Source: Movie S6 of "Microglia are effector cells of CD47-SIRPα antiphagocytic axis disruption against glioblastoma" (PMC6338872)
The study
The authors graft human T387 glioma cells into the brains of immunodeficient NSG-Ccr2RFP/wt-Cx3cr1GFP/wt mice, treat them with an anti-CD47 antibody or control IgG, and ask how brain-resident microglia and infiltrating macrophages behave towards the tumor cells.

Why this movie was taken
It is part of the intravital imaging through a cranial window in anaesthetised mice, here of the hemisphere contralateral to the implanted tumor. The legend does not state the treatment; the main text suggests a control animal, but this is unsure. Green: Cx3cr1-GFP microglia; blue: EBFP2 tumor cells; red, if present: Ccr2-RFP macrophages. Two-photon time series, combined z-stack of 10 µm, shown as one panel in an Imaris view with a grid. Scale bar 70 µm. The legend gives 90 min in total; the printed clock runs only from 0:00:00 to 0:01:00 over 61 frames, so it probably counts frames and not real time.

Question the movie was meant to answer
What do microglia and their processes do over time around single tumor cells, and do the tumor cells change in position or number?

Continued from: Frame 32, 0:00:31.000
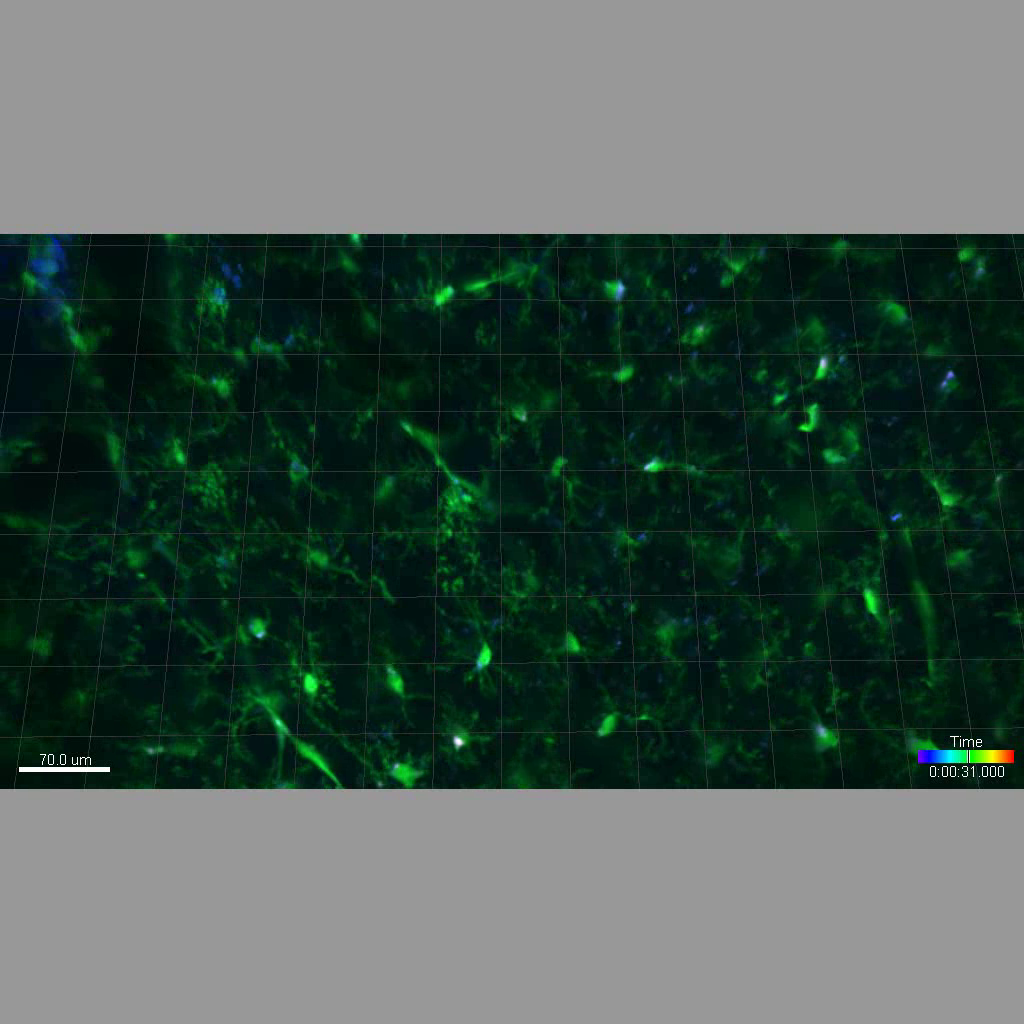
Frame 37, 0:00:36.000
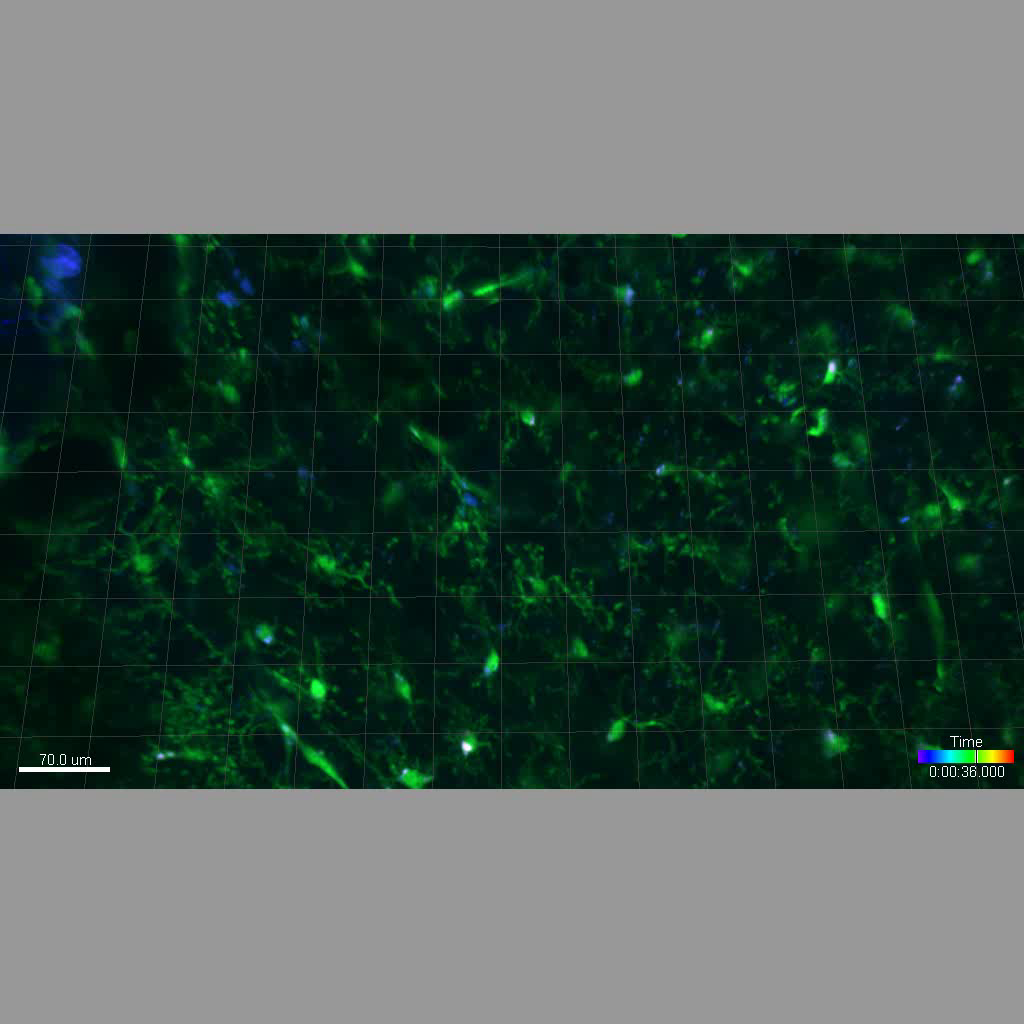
A candidate tumor cell now emerges among the microglia, next to the lower end of the capillary-like profile. Its EBFP2-channel signal grows from a speck about 3 µm wide to a compact body of 11–13 µm within about 7 minutes (if 61 frames span 90), and it stays in place relative to the somata around it. The authors' legend describes an "upcoming tumor cell" mid-field in this half of the recording, and this body fits that position. It probably comes up because the slab is sinking past it, since a second EBFP2-channel body at the upper left widens to about 15 µm and the mass beside the vessel brightens over the same minutes.

Bead-like microglial processes flank the emerging body on the side away from the capillary, then thin as it fills in. That order, processes first and body second, also occurs at the upper left, and fits microglial tips lying over each body. Contact is therefore plausible, but no process wraps either body and neither is engulfed.

Elsewhere the same bead pattern appears with no EBFP2 target. The ball left of the capillary becomes a compact bright spot and then stouter processes, and a tangle right of the capillary condenses toward a bright centre, as a soma and its arbor would when passing through the slab. A fresh tuft of beads fills a spot near the lower left. Brief ATP-driven gathering can't be excluded, but it isn't needed to explain these changes.

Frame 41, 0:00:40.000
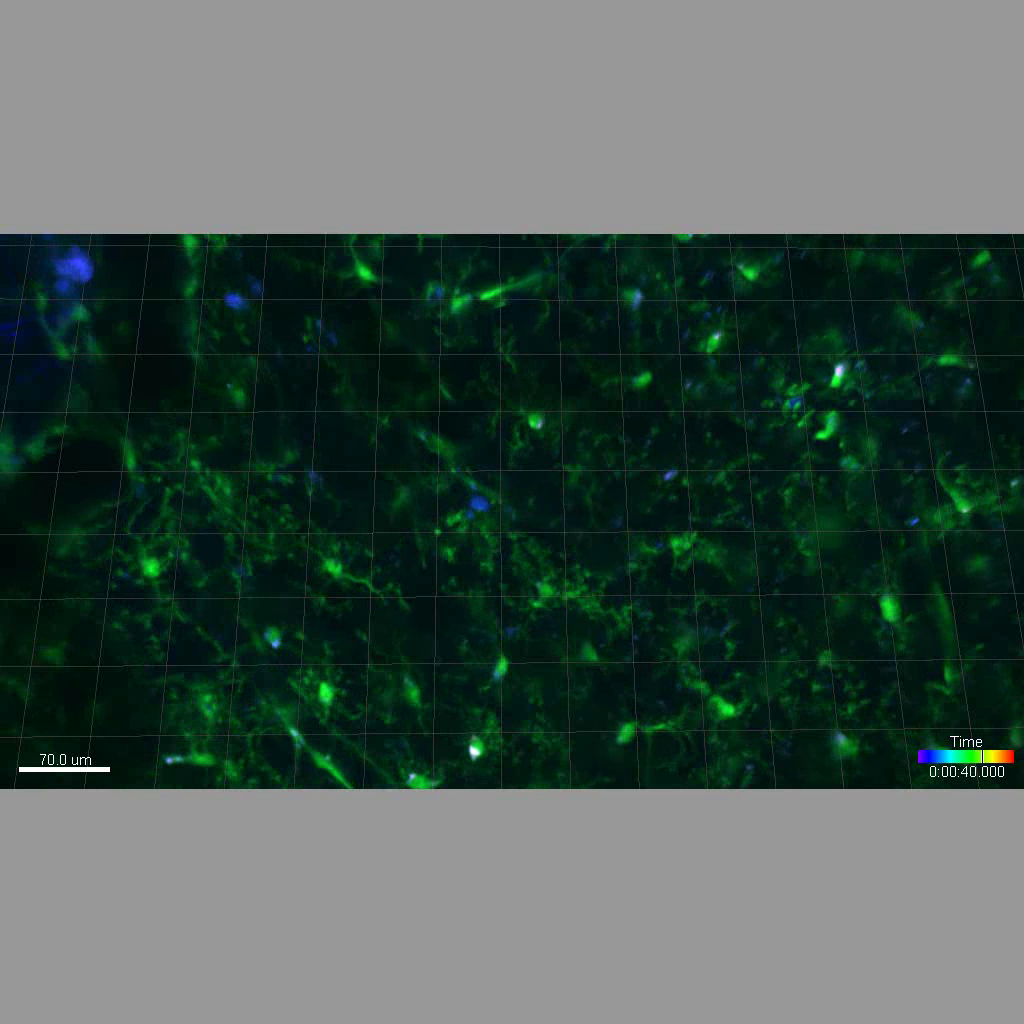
The candidate tumor cell beside the capillary-like profile keeps growing in view while nearby microglial processes thin around it. Its EBFP2-channel body widens to about 15–17 µm over roughly 6 minutes (if 61 frames span 90), and it moves only with the tissue, about 7 µm. A few bead-like tips remain near one edge, without enclosing it. The upper-left body also sharpens, reaching about 17 µm, while the processes that surrounded it drop out of focus.

Near the upper right, beaded tips form a rosette around a third EBFP2-channel patch, about 7–10 µm across, beside the bent cell. The tips begin to spread as the patch brightens. Process tips appear first and the EBFP2-channel body fills in behind them, now at a third site, so microglial tips probably lie against these bodies, although an overlying arbor could look the same.

The tuft near the lower left shrinks to a compact bright spot within about 3 minutes while its total GFP more than triples, then dims. Material must have entered the slab, so this is probably a microglial soma and arbor passing through and not processes converging. Late in the interval, short tips appear around the bright soma right of that site. No engulfment is visible.

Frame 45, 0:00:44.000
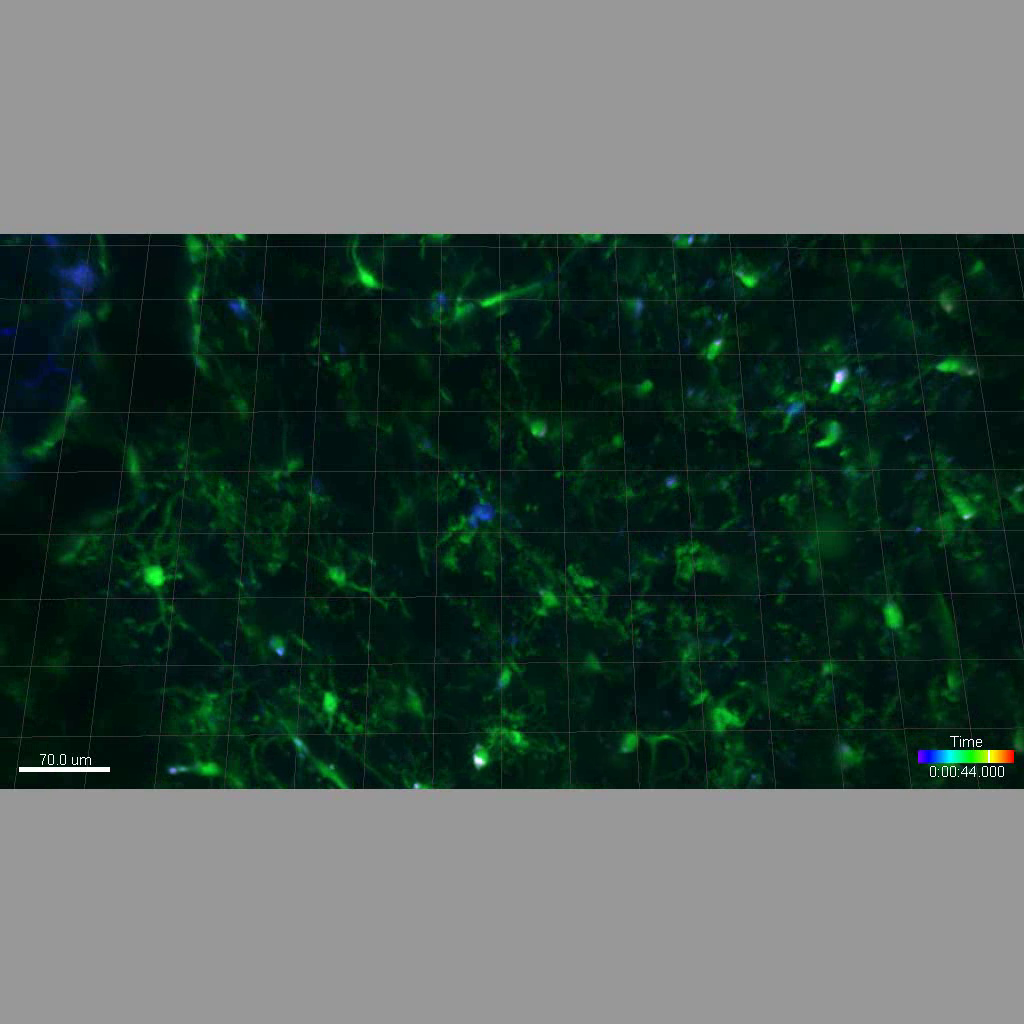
A microglia comes into the slab beside the bright mixed-channel soma near the bottom, while processes stay close to the candidate tumor cell. A haze of fine branches at the bottom becomes a bushy tuft within about 3 minutes (if 61 frames span 90), then gives way to a compact, elongated bright body with a few strands. Distal arbor, then soma, is the order expected when a ramified cell drifts into view, so it need not be processes converging. Somata shift together by about 7 µm.

Below the capillary-like profile, the EBFP2-channel body reaches about 19 µm, the size of a small tumor cell. Microglial processes form a claw-like fan against its lower edge, and small bead-like tips appear on its far side. This is the closest association so far, and it fits scanning by neighbouring microglia, though stacking within the 10 µm slab could mimic contact.

At the upper right, the rosette opens into a few curved processes as the EBFP2-channel patch at its centre becomes brighter and more distinct. One process now runs along the patch. None of these bodies is engulfed or breaks up.

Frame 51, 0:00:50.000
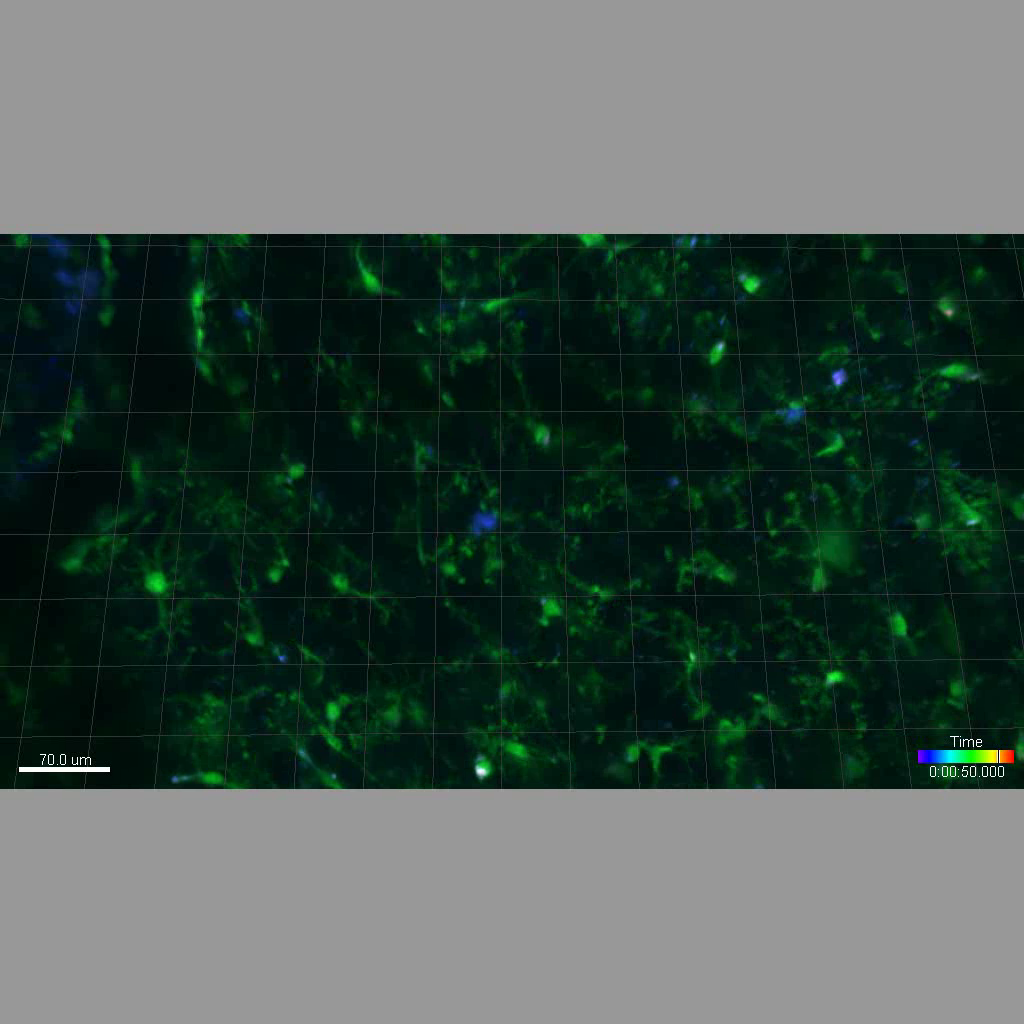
Microglia keep their positions while the slab drifts on to others. Over about 9 minutes (if 61 frames span 90), somata move together by about 6 µm, but many earlier cells have left view and new ones have replaced them. At the lower right, a faint star of branches gains a compact bright centre and a fan of processes, as expected when a ramified microglia drifts through the 10 µm slab.

At the upper right, a bright mixed-channel profile loses its GFP-positive part late in the interval and leaves a compact body about 13 µm across, richer in EBFP2-channel signal than before. The bent cell below it thins. Both fit focal change better than cell separation or digestion. The neighbouring EBFP2-channel patch beside the bent cell widens to about 15 µm.

Below the capillary-like profile, the claw opens into scattered tips while the candidate tumor cell holds near 19–21 µm. It keeps its shape and place, so contact, if it occurred, left the cell intact over this interval. Around a hazy GFP-positive body at the right, beaded processes form a partial arc, either real wrapping or its own arbor coming into focus.

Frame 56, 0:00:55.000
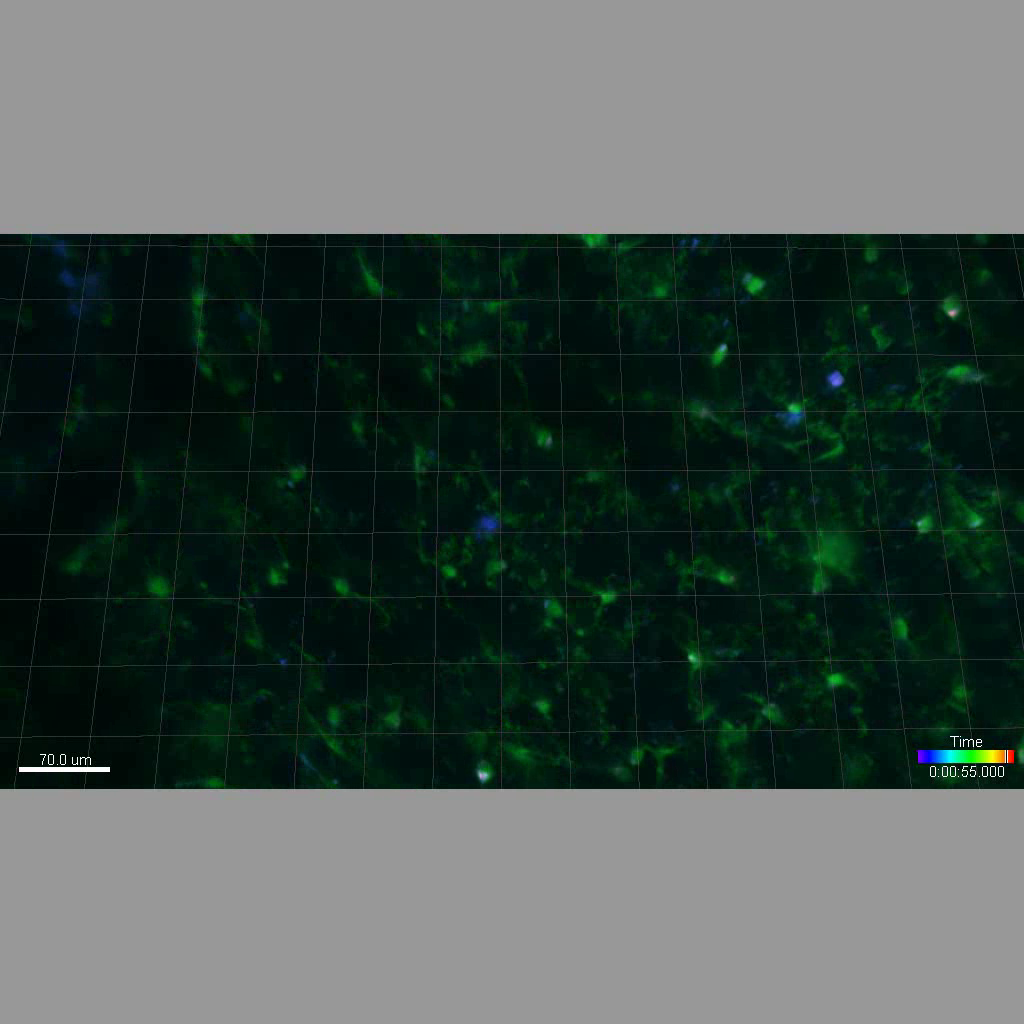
Microglia hold their positions as their GFP signal dims, most strongly on the left side of the tissue. Cx3cr1 downregulation is unlikely to explain this, because GFP persists for many hours and the interval is about 7 minutes if 61 frames span 90. The unevenness favours a tilted focus or poorer light transmission over simple bleaching. Fading arbors there shouldn't be read as retraction. Somata shift together by only about 3 µm.

At the upper right, where signal holds better, a GFP-positive spot about 9–10 µm across becomes distinct at the edge of the EBFP2-channel patch beside the bent cell, and long, curved processes become visible below it. At that size it could be a small microglial soma or a thick process end lying against a tumor cell or debris, but a depth change could also superimpose them. The patch persists, with no visible engulfment. The neighbouring mixed-channel body also stays compact and in place.

Below the capillary-like profile, beaded tips remain near the dimmer candidate tumor cell without enclosing it. No EBFP2-channel body moves relative to its neighbours or disappears from the better-lit right side, while the upper-left body fades from view.

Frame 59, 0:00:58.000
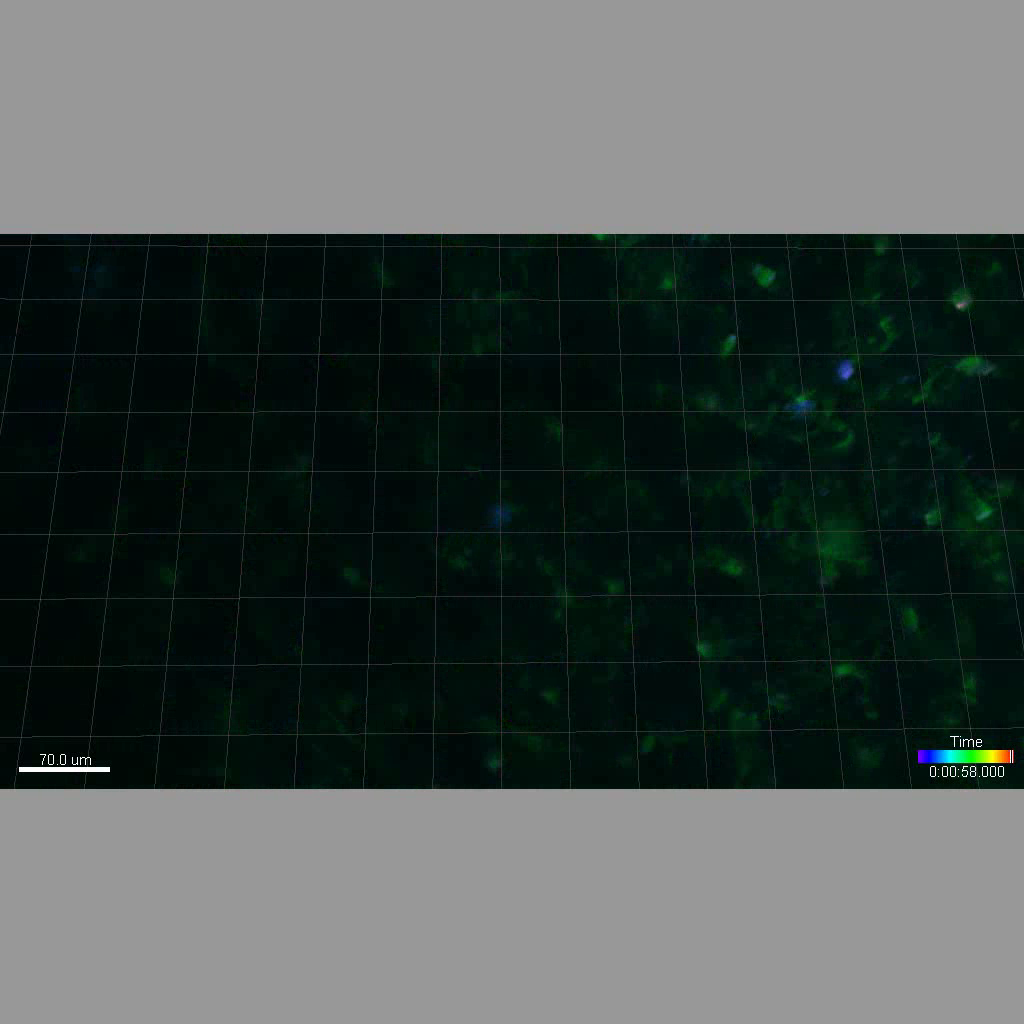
The microglia are probably unchanged; what is failing is our view of them. Over about 4 to 5 minutes (if 61 frames span 90), GFP fades step by step from the left side of the tissue toward the right, taking fine arbors first and leaving somata as blurs. The EBFP2-channel bodies near the capillary-like profile and at the upper left dim along with it. Loss of two unrelated signals in one spatial gradient argues against process retraction, tumor-cell death or digestion, and favours failing light transmission or tilt, perhaps immersion fluid receding, which is a guess.

Somata and EBFP2-channel bodies then jump together by roughly 9–12 µm, almost all in the last step, so the brain or window moved and no cell migrated.

At the upper right, the compact mixed-channel body persists, and the GFP-positive spot still sits on the EBFP2-channel patch beside the bent cell, though fainter. That association has survived the jump, yet with depth uncertain, superposition remains possible. I see no engulfment.

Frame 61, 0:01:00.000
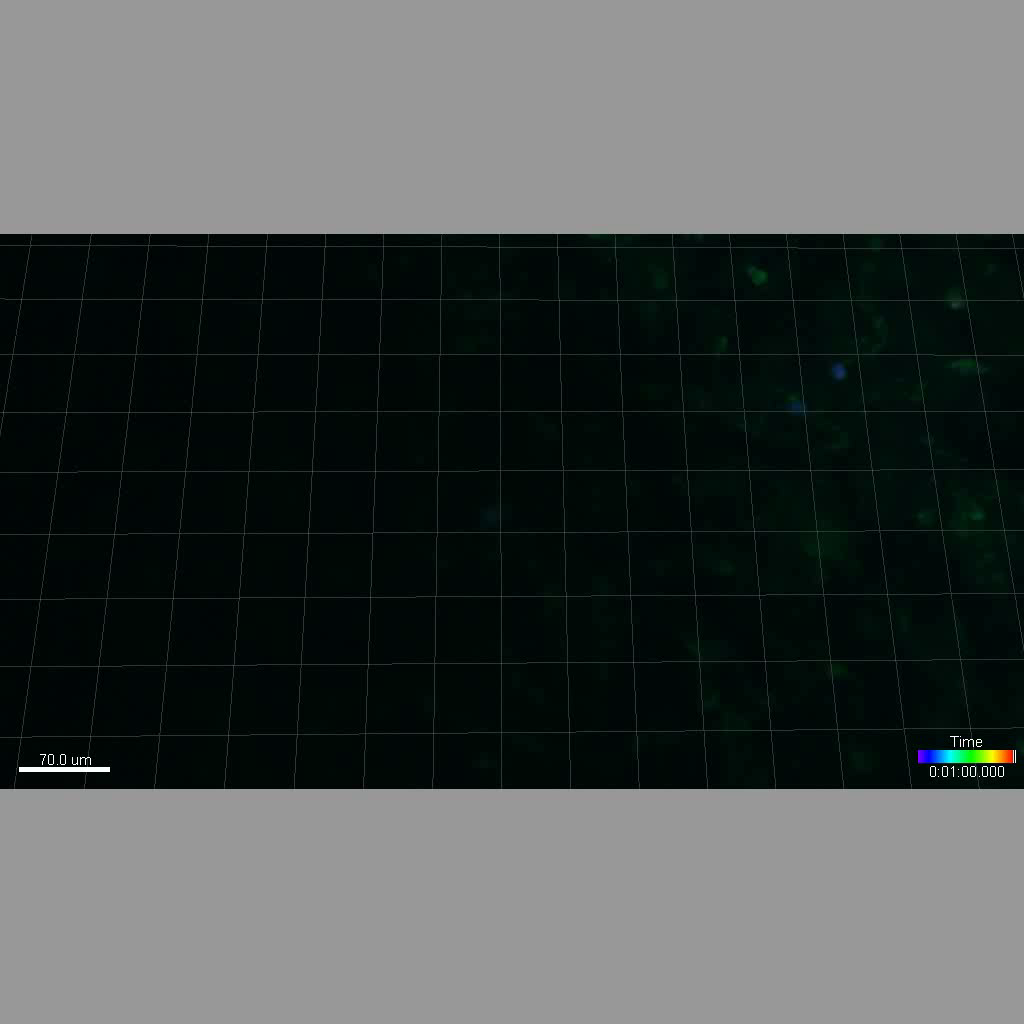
The microglia probably stay as they were while the tissue's signal nearly disappears, over about 3 minutes if 61 frames span 90. GFP fades in both steps, reaching even the brighter cells at the right, and the candidate tumor cell by the capillary-like profile dims out as well. Reporter protein cannot be lost so fast across a whole population, so failing excitation or focus remains the better reading than cell death. Somata and EBFP2-channel bodies shift together by about 5 µm.

At the upper right, the compact body outlasts most GFP and keeps its distance from the patch beside the bent cell. At roughly 10–15 µm across it could be a rounded tumor cell, but it has carried signal in several channels, so autofluorescent debris or a phagocyte remains possible. The GFP-positive spot on the neighbouring patch is now barely visible, so its contact can't be judged.

The movie ends with microglia territorial, process changes confounded by depth drift, and no visible engulfment or migration of a tumor candidate. Tumor-cell number can't be reliably scored here.

